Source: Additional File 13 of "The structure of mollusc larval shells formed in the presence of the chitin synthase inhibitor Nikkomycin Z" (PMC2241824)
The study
The authors rear larvae of the marine mussel Mytilus galloprovincialis in seawater containing Nikkomycin Z, a competitive inhibitor of chitin synthase, and examine the larvae and their two-valved shells by light and electron microscopy, to test what chitin synthesis does in larval shell formation.

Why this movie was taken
It is one of a set of films of living larvae at different ages, with and without the drug. Here the larvae are 12 days old (counted from fertilization) and have been treated for the last 7 days. The paper's test cultures used 5 or 10 µM; the concentration in this film is not stated. Single view, several larvae in the field, filmed directly in the culture dish with an inverted microscope, 32× objective and colour video camera. No stain or fluorescent marker is described, so colours do not report a label. No clock or scale bar is visible; frame timing is not stated.

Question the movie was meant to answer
What do the shells, bodies and movements of 12-day larvae look like after 7 days in the drug?

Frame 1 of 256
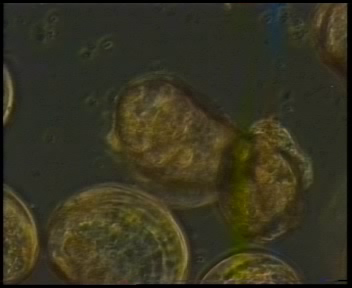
These are veliger larvae of a mussel, each a soft body held between two hinged valves. Normally, the mantle edge adds organic matrix and calcium carbonate at the shell margin, adductor muscle closes the valves, and retractors pull in the velum, the ciliated lobe used for swimming and feeding; in another bivalve's larvae the velum retractors run from the developing shell into the velum [PMC4282732]. Chitin, made by a transmembrane synthase from UDP-N-acetylglucosamine, is part of the matrix; in molluscs this enzyme carries a myosin-like domain, suggesting a link to the cytoskeleton. Nikkomycin Z competes with the substrate. Because treatment began on day 5, the first D-shaped shell had already formed, so the drug should mainly challenge later marginal growth and upkeep of the shell and its attachments.

The larvae differ markedly. One neighbour keeps a smooth, rounded shell with concentric lines near its margin, consistent with incremental growth. The central larva's body is a dense, granular mass. A pale band lies outside its dark edge on the side facing that neighbour, either a valve margin seen obliquely or soft tissue in the gape, and a small lobe projects at the end away from the adjacent larva. The adjacent larva has ragged-looking tissue outside its shell outline, either extended velum or tissue it cannot withdraw; the strip of stronger colour crossing it is probably a camera effect, not gut algae. A still frame cannot show whether cilia or muscles work, or separate drug damage from tilted viewing.

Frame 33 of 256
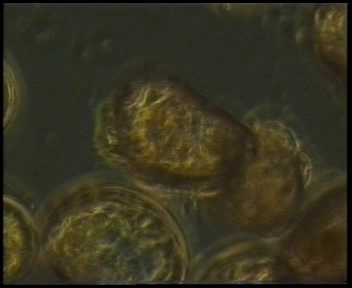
The central larva appears to be holding its shell partly open with soft tissue exposed, and cilia on that tissue are probably beating. Fine parallel streaks now fan out from the pale band toward the smooth-shelled neighbour. They look like long velar cilia, and they change from frame to frame about twice as much as body texture of similar contrast, so the ciliated cells probably still work after a week of drug, although single strokes cannot be followed. The small lobe at the end of the shell has broadened into a granular flap. The focal plane also shifted, so part of the flap's apparent spread may be tissue coming into focus rather than active extension.

The adjacent larva keeps its ragged tissue outside the shell throughout, with no sign of retraction. That fits weak retractors or faulty muscle-to-shell attachment, but also a relaxed animal with its velum out. Its tissue shows no comparable flicker. Another larva glides in beside it while the others hardly move, probably swimming, though gentle drift is possible. The smooth-shelled neighbour stays in place, with no tissue protruding.

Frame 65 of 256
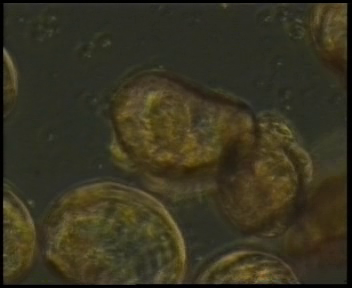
The larvae stay almost where they are, and no valve closure or withdrawal is visible, so the main gain is anatomical. Focus moves through the central larva, revealing a rounded, walled compartment inside the granular body, probably stomach or digestive gland. A discrete organ suggests that a week of drug has not dissolved the body into an unstructured mass.

Its exposed flap thins to a small lobe beside a now sharply defined shell edge. This shrinks gradually with the focus change, so it is not evidence of retraction, and the broad flap described earlier was probably largely a focus effect too. The opposite rim keeps a pale band with short streaks, which supports ciliated velar tissue protruding there; their beating is still unresolved.

The adjacent larva's tissue now resolves into rounded lobes still lying outside its shell. Such persistent exposure fits failed retraction, perhaps from weak muscle-to-shell anchorage, but a relaxed, extended velum remains possible.

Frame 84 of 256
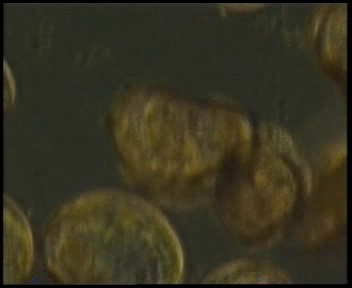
The central larva begins to turn while its neighbours stay put. Its hinge side, which sloped steeply, swings slowly through roughly 7 degrees and comes to show a shallow dip, and its internal texture turns with it. The turn precedes any dish movement, so it probably comes from the larva's own velar cilia, although a push from its neighbour is possible. No larva closes its valves or withdraws tissue. The only large displacement comes at the end, when shells and suspended particles shift together and smear in one direction, so the dish or stage moved.

The central larva's pale band keeps faint streaks at first, then loses them and shows a smooth, curved outer edge. Cilia slip out of view when focus or tilt changes, so this does not argue against a velum, though part of the band could be a valve margin. Its small exposed lobe fades gradually, without a retraction-like jerk.

The adjacent larva still carries its rounded lobes outside the shell. Continued exposure remains compatible with poor retractor function or weakened attachment to the shell, possibly because chitin synthesis was inhibited, but without a visible contraction attempt these frames cannot distinguish failed retraction from a relaxed or dying animal.

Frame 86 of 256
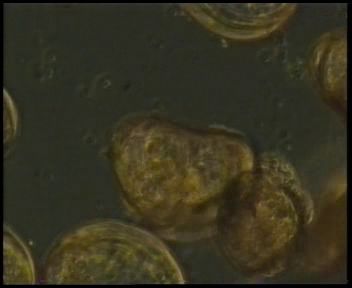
The larvae stay passive while the dish or stage moves: shells, exposed tissue and suspended particles all shift by about the same amount and keep their spacing, so none of this is swimming. When the image steadies, the adjacent larva still carries the same granular lobes outside its shell, and the central larva shows no valve closure. Healthy veligers often withdraw the velum when disturbed, but so brief and possibly gentle a movement is a weak test of retractors or their shell attachment.

The central larva's small lobe is at most a faint bulge on its margin. It faded before the jolt as the animal turned and focus changed, so its loss is not evidence of withdrawal, although withdrawal cannot be excluded.

The shift brings more of another larva into view, with several concentric lines along a smooth shell margin and no obvious protruding tissue. Like those of the smooth-shelled neighbour, these lines probably record incremental mantle secretion. Some larvae therefore retain an orderly shell despite treatment, though the lines cannot be dated to before or after day 5.

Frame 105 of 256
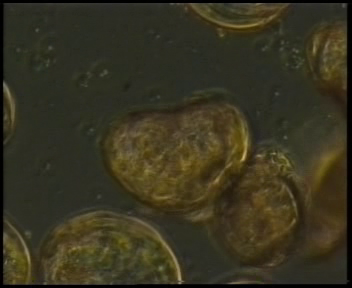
The central larva keeps turning on its own, now faster, while its neighbours share only a small common drift. It turns by about 20 degrees and tilts, so its hinge side swings away from the adjacent larva's contact point. Nearby particle clusters keep their spacing, so a broad water current is unlikely. Velar cilia pushing against the water, the dish or the neighbour could supply the torque, though no stroke is resolved. Because the turn had started before the dish moved, passive rolling after that jolt is an unlikely explanation.

As the larva tilts, the pale band narrows to small pale lobes outside the margin, while bright curved lines sharpen along the shell. Those lines are probably the valve edge, which leaves the pale lobes beyond it as likely velum or mantle in the gape. The opposite edge now shows a clear indentation. If this is the hinge, it differs from the straight hinge of a D-shaped larva and from the outward-bulging umbo expected later, but viewing angle could exaggerate it.

The adjacent larva shows fewer exposed lobes, mainly at one end. Focus and possibly its own tilt also changed, so this is not secure evidence of retraction.

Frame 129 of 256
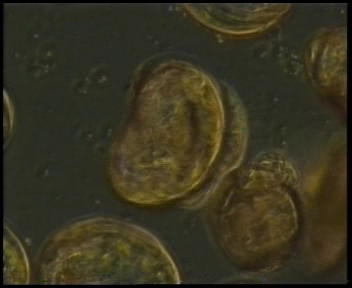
The central larva turns under its own power, almost certainly driven by its velar cilia. It pivots slowly at first, then faster, and its indented edge swings through about half a right angle while the neighbours and particle clusters share only a small drift. That makes a current or passive rolling unlikely, although no ciliary stroke is resolved.

As it turns, pale lobes appear beyond the shell margin opposite the indentation, then merge into a broad, finely textured crescent. The lobes change outline and are scalloped, which suits soft velum emerging through the ventral gape better than rigid shell. Tilt could still be exposing tissue that was already out. The indentation travels with the larva, supporting a real dorsal feature, probably at the hinge, though its depth varies with tilt.

The adjacent larva's lobes sharpen into a honeycomb-like cluster, still outside the shell, so their apparent reduction was not retraction.

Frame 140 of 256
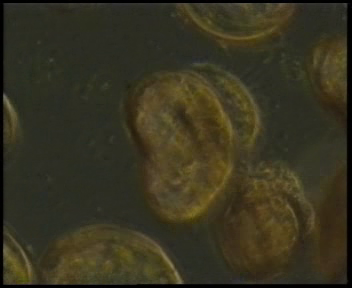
The central larva makes another pivot, probably rowed by its velum: it swings quickly by roughly a third of a right angle, then nearly stops, while its neighbours hold position. During the swing, the broad crescent along its gape gives way to a domed, granular lobe at one end, with faint hair-like streaks radiating into the water. Granular tissue plus a fringe fits a protruding velar lobe and strengthens the case for surviving cilia, although no beat is resolved. The crescent's disappearing half could have been drawn in, but it vanishes as the larva tilts, so it may simply be hidden behind the body.

The dorsal indentation stays with the larva through this turn, so the kidney-like outline is not unique to one viewing angle; whether it reflects drug-altered hinge growth remains a guess.

The adjacent larva's exposed tissue now reaches farther around its shell, starting before the final blur and whole-field shift. That could be slow active extension, or hidden tissue coming into view, but again not withdrawal.

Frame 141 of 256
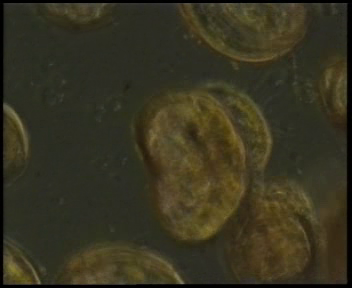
The larvae do nothing visibly active in this single-frame step. All of them, along with the suspended particles, move by about the same amount in the same direction, so the dish or stage is still shifting and none of this is swimming. The central larva keeps its orientation, its dorsal indentation and the granular lobe at its gape, so it adds no turn of its own. The adjacent larva still has tissue outside its shell, and its slightly softer outline is best explained by motion and focus. Neither animal withdraws tissue or closes its valves, but one frame is probably too short for a retractor or adductor response, so this says little about muscle attachment under the drug.

The shift brings more of a smooth-edged larva into view, with orderly concentric lines and no obvious exposed tissue. This again shows that shell and body condition vary among larvae in the same treated dish.

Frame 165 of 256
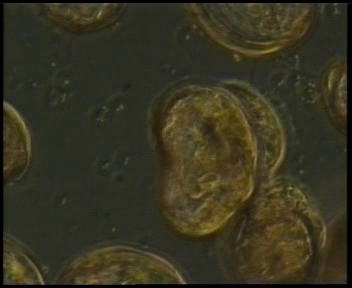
The central larva now creeps velum first instead of pivoting, probably drawn by beating velar cilia. After the dish settles, it first holds still, then slides slowly toward the side bearing its exposed lobe, turning little while its neighbours and the particle clusters barely move. Hair-like streaks stand out beyond the lobe's outer edge before and as the slide begins, then fade as focus changes. The lobe and its fringe change from frame to frame far more than the larva's body, which supports active cilia after a week of drug, though single strokes are not resolved and a gentle push from outside could add to the movement.

The lobe gains a smooth outer border but stays out throughout, with no retraction or valve closure. A thin strand running from it toward the adjacent larva comes and goes with focus; it could be a tissue edge or mucus.

Inside the central larva, a looped fold emerges, possibly gut, again mainly through focus. The adjacent larva's lobes remain outside its shell, so failed retraction and relaxed extension are still not separable.

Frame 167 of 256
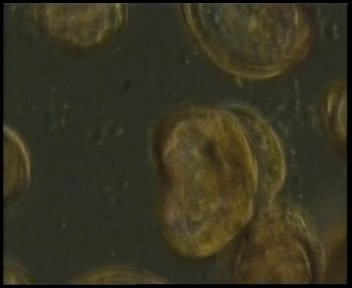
The larvae do nothing visibly active in this brief interval. The dish or stage moves again, carrying the central larva, its neighbours and the suspended particles the same distance in the same direction, so the central larva's creeping cannot be followed here. It keeps its orientation, dorsal indentation and exposed lobe, and the pale strand still reaches from the lobe toward the adjacent larva. The looped fold, possibly gut, fades only because motion blurs the tissue.

Neither the central nor the adjacent larva pulls in its exposed tissue or closes its valves during this disturbance. That is consistent with weak retractors or poor muscle anchorage under the drug, but two frames may be too short for a response, and the animals may barely feel a movement they share with the water.

More of another larva comes into view, with a granular body and bright, layered edges at one side, possibly valve margins; the blur leaves its shell condition unclear.

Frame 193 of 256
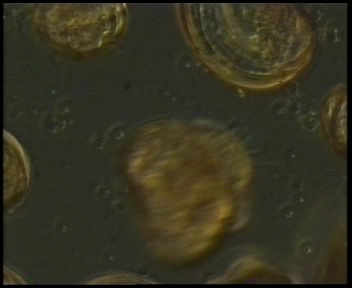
The adjacent larva drops away first, and the central larva then swims off, most likely rowed by its velum. Once the dish settles both barely move. The adjacent larva then slides away from its neighbour with its honeycomb-like lobes still exposed, and only a few frames later does the central larva slide toward its indented dorsal side, accelerating until its body smears. Particle clusters and settled shells stay sharp and in place. Fine streaks fan from the outer edge of the exposed lobe as the central larva speeds up, which strengthens the case for working velar cilia, although no stroke is resolved. This is roughly opposite to its earlier creep, so it may have changed its stroke or tilt, or come free once contact was lost.

The adjacent larva may be swimming, or be pushed off by the central larva's ciliary current.

Their separation corrects the strand reading: it resolves into a smooth, finger-like flap that travels with the central larva, so it is probably a velar or mantle fold, or perhaps the foot, not mucus bridging the animals. Swimming and exposed tissue persist in the central larva, so motility does not show that the retractors work.

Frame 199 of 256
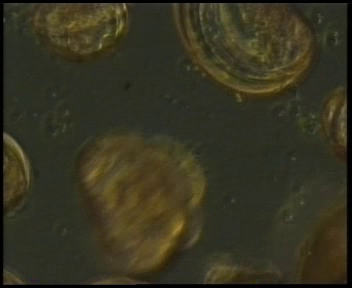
The central larva keeps swimming, but unevenly. It glides hinge side first, slows partway, then curves off and speeds up again until its body smears. Particle clusters stay put and the smooth-shelled neighbour shifts only slightly, so a shared current or stage movement cannot explain the travel. A change of thrust or pace without outside contact suggests its own velar cilia are driving it.

Fine streaks stand out from the exposed lobe through most of the glide, on the trailing side. Veligers normally swim with the velum leading, so this hinge-first travel is unusual; a tilted body or contact with the dish floor might redirect the thrust. No beat is resolved.

The lobe and finger-like flap ride along without being drawn in, so the ciliary drive again says nothing about the retractors. The dorsal indentation looks flatter by the end, probably from tilt and motion blur, so its depth remains unreliable evidence of abnormal hinge growth.

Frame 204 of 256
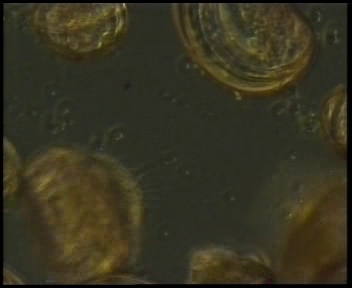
The central larva keeps swimming hinge first at a fairly steady pace, roughly one fifteenth of its length per frame, probably rowed by its velum, until it meets the larva ahead. That larva holds still until the last frame, then shifts away with its shell rim blurred, as if the swimmer had shoved it. The settled smooth-shelled larvae and particle clusters hardly move, so no shared current carries the swimmer.

The exposed crescent stays on the trailing side, and by the end long, separate hairs project from it into the water. Their length and spacing suit the compound cilia of a velum and argue against a valve edge, though single strokes remain unresolved.

The finger-like flap blends into the crescent as the body turns slightly, so it is probably hidden rather than withdrawn. No valve closure follows contact, but there has been almost no time for one.

The adjacent larva, its granular lobes still outside the shell, follows more slowly in the same direction, with a large out-of-focus larva behind it. The large one is probably swimming; the adjacent one may be swimming, drawn along by local flow, or pushed.

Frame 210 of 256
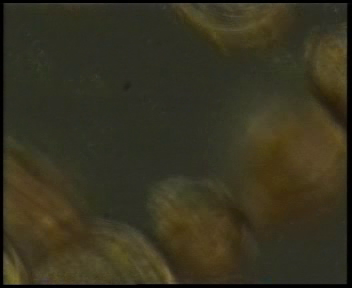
The central larva keeps gliding hinge first after the collision, slowing briefly at contact and then regaining much its earlier pace, so its velar cilia probably still supply thrust. The larva it met slips out of view just ahead of it while settled shells and particles hold still, which supports a shove. The swimmer's crescent loses its hairs and narrows, but the body tilts and blurs, so this is not secure evidence of retraction; no valve closure is visible after contact.

The two larvae behind also travel relative to the particles. The larger, out-of-focus one, probably above the settled animals, moves fastest, so it is likely swimming. The smaller one is the adjacent larva that parted from the swimmer; it follows more slowly, close against the large one, and could be swimming, drawn along by a ciliary current or nudged. Its exposed lobes lead and soften into a pale cap, which fits motion blur and defocus of the same tissue.

A small common shift midway, then a larger one with defocus at the end, come from the dish or stage, so the final displacement cannot be credited to the larvae. Motility therefore probably survives in at least the central and the large larva.

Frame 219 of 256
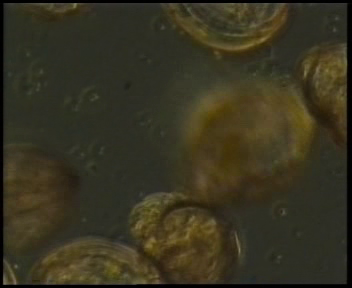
The large, out-of-focus larva moves by itself above the settled animals, probably held up by velar cilia. It shifts slowly away from the larva beside it, briefly comes clearer, then blurs again while its neighbours stay sharp, so it is rising or tilting rather than following the focus. While clearer, it shows a curled, bright-edged flap next to a clear zone, possibly a mantle or velar fold or a thick shell margin seen obliquely. Its later fading is not retraction.

The small lobed larva, the central larva's former neighbour, has nearly stopped relative to the particles, which suggests it was drawn or pushed along, or swims in bouts. In sharper focus, a broad granular lobe bulges past a distinct dark edge, probably the shell margin, and stays out. The same tissue has therefore remained exposed through contact, travel and dish movement, so simple momentary extension becomes a less likely explanation.

The striped larva at its far side, probably the earlier swimmer, has stopped gliding and rolled into a pointed, edge-on profile. Midway, everything shifts together with the dish.

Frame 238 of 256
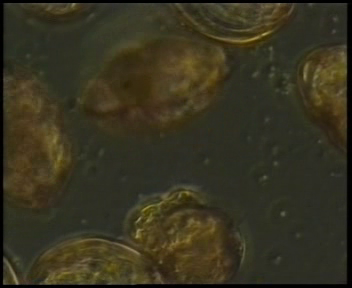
The large larva swims clear of its neighbours while rolling, probably driven by velar cilia: its rounded outline narrows to a spindle as it travels toward the smooth-shelled larva, faster early on and then more slowly. The small lobed larva and most particles hold nearly still, so a shared current is unlikely. A faint halo hangs off its leading side, possibly out-of-focus cilia, but no beat is resolved.

As it turns, a bright curved edge appears with a granular band beyond it. The edge favours a valve margin over the earlier soft-flap reading, and the band could be tissue in the gape or the second valve seen obliquely.

The striped larva, probably the earlier swimmer, moves again and rolls, its streaked shell face giving way to a granular side; its stop was only a pause.

The small larva's lobe resolves into a honeycomb crest once the large larva uncovers it and focus improves. It stays out, so retraction remains unseen although motility persists.

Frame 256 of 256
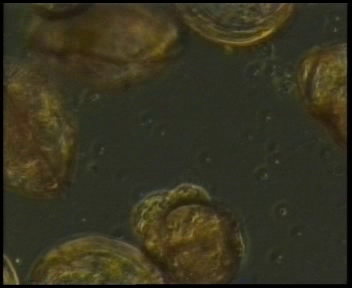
The large larva keeps swimming, most likely on velar cilia, but it veers away from the smooth-shelled larva and slides off along its own long axis. It turns by roughly a quarter of a right angle, starting slowly and moving fastest at the end, while the particles beneath stay put, so neither a shared current nor stage movement carries it. No beat is resolved.

Its dark curved edge now runs almost the length of the spindle, with a granular band beyond it that keeps its own rounded border. That leans toward two valves seen nearly edge-on, though swollen tissue in an open gape remains possible.

The granular larva beside its path turns slightly early on, then nearly stops. The small larva's honeycomb crest resolves with focus into two rounded lobes that stay outside the shell edge. They flicker no more than the rest of its body, so beating cilia are not evident on them. The film thus ends with motility surviving in some treated larvae, but no clear retraction or valve closure; without untreated larvae in the same film, it cannot by itself tie the persistent exposure to chitin inhibition.

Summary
A mussel veliger swims and feeds with a ciliated velum extended through the shell gape. Retractor muscles withdraw it, an adductor closes the valves, and the mantle edge adds shell. The film has no timescale, so times are frame numbers. Several displacements (frames 84–86, 140–141, 166–168, 209–210) are whole-field dish shifts. The central larva starts turning before the first of these, by about frame 60, and by frame 140 has turned through roughly 100 degrees. It creeps velum first by frame 165, then, after its neighbour drops away, glides hinge first through frames 188–208, displacing another larva. A hair-bearing crescent lies outside its valve margin. In frames 16–34 and 148–164 this fringe flickers much more than the body, so velar cilia probably beat, though single strokes are not resolved. A large, out-of-focus larva swims and rolls from about frames 204–256. The adjacent larva keeps honeycomb-like lobes outside its shell; it can be followed continuously into the small lobed larva seen to the end. No clear retraction or valve closure appears.

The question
Largely answered in description, not in cause. Shells vary: some larvae keep smooth margins with concentric lines (frames 1, 86, 204, 256), while the central larva is kidney-shaped with a dorsal indentation that stays with it as it turns (frames 105–190). Untreated 8-day larvae in a companion film mostly have straight hinges, while curved or indented hinges recur in two other films of treated larvae, which favours a drug effect. However, one untreated 8-day larva also had a bent hinge and protruding tissue. At the same stated objective the central and smooth-shelled larvae are no longer than untreated 5-day larvae and shorter than 8-day ones; corrected for objective, they are about 0.6 of one untreated 12-day larva. These are few animals measured by hand, but they fit growth stalled since treatment began. Bodies retain compartments, and at least two larvae hold tissue outside their valves (frames 165, 256). An exposed ciliated velum alone is normal, being seen in untreated larvae too. Some treated larvae still turn and swim, but the fastest central glide is slower per frame than that of an untreated 5-day swimmer. Failure to retract is not demonstrated, because no withdrawal attempt or controlled stimulus is visible.

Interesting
1. The central larva travels hinge first, with its ciliated crescent trailing (frames 193–204), although it crept velum first earlier. Untreated 5-day larvae in a companion film move velum first. Abnormal velar posture, altered beat or floor contact could redirect thrust. I am fairly sure of the direction, unsure of the cause. High-speed imaging with tracer beads, in open water and near the floor, would test this.

2. The adjacent larva's exposed lobes stay out from frame 1 to frame 256 and, unlike the central larva's crescent, flicker no more than its body. They could be a velum with idle or lost cilia, swollen cells or herniated mantle. Persistence is secure; identity is not. Cilia and muscle staining, electron microscopy and a mechanical or chemical withdrawal stimulus, with controls, would separate these.

3. The smooth-shelled larvae show no clear swimming, while the central larva, with tissue exposed, swims. Intact larvae may simply be closed, but some could be moribund, and fast swimmers may have left the focal plane. Confidence is low, given few animals. Tracking many larvae with viability staining, shell scoring and drug washout would test the association.

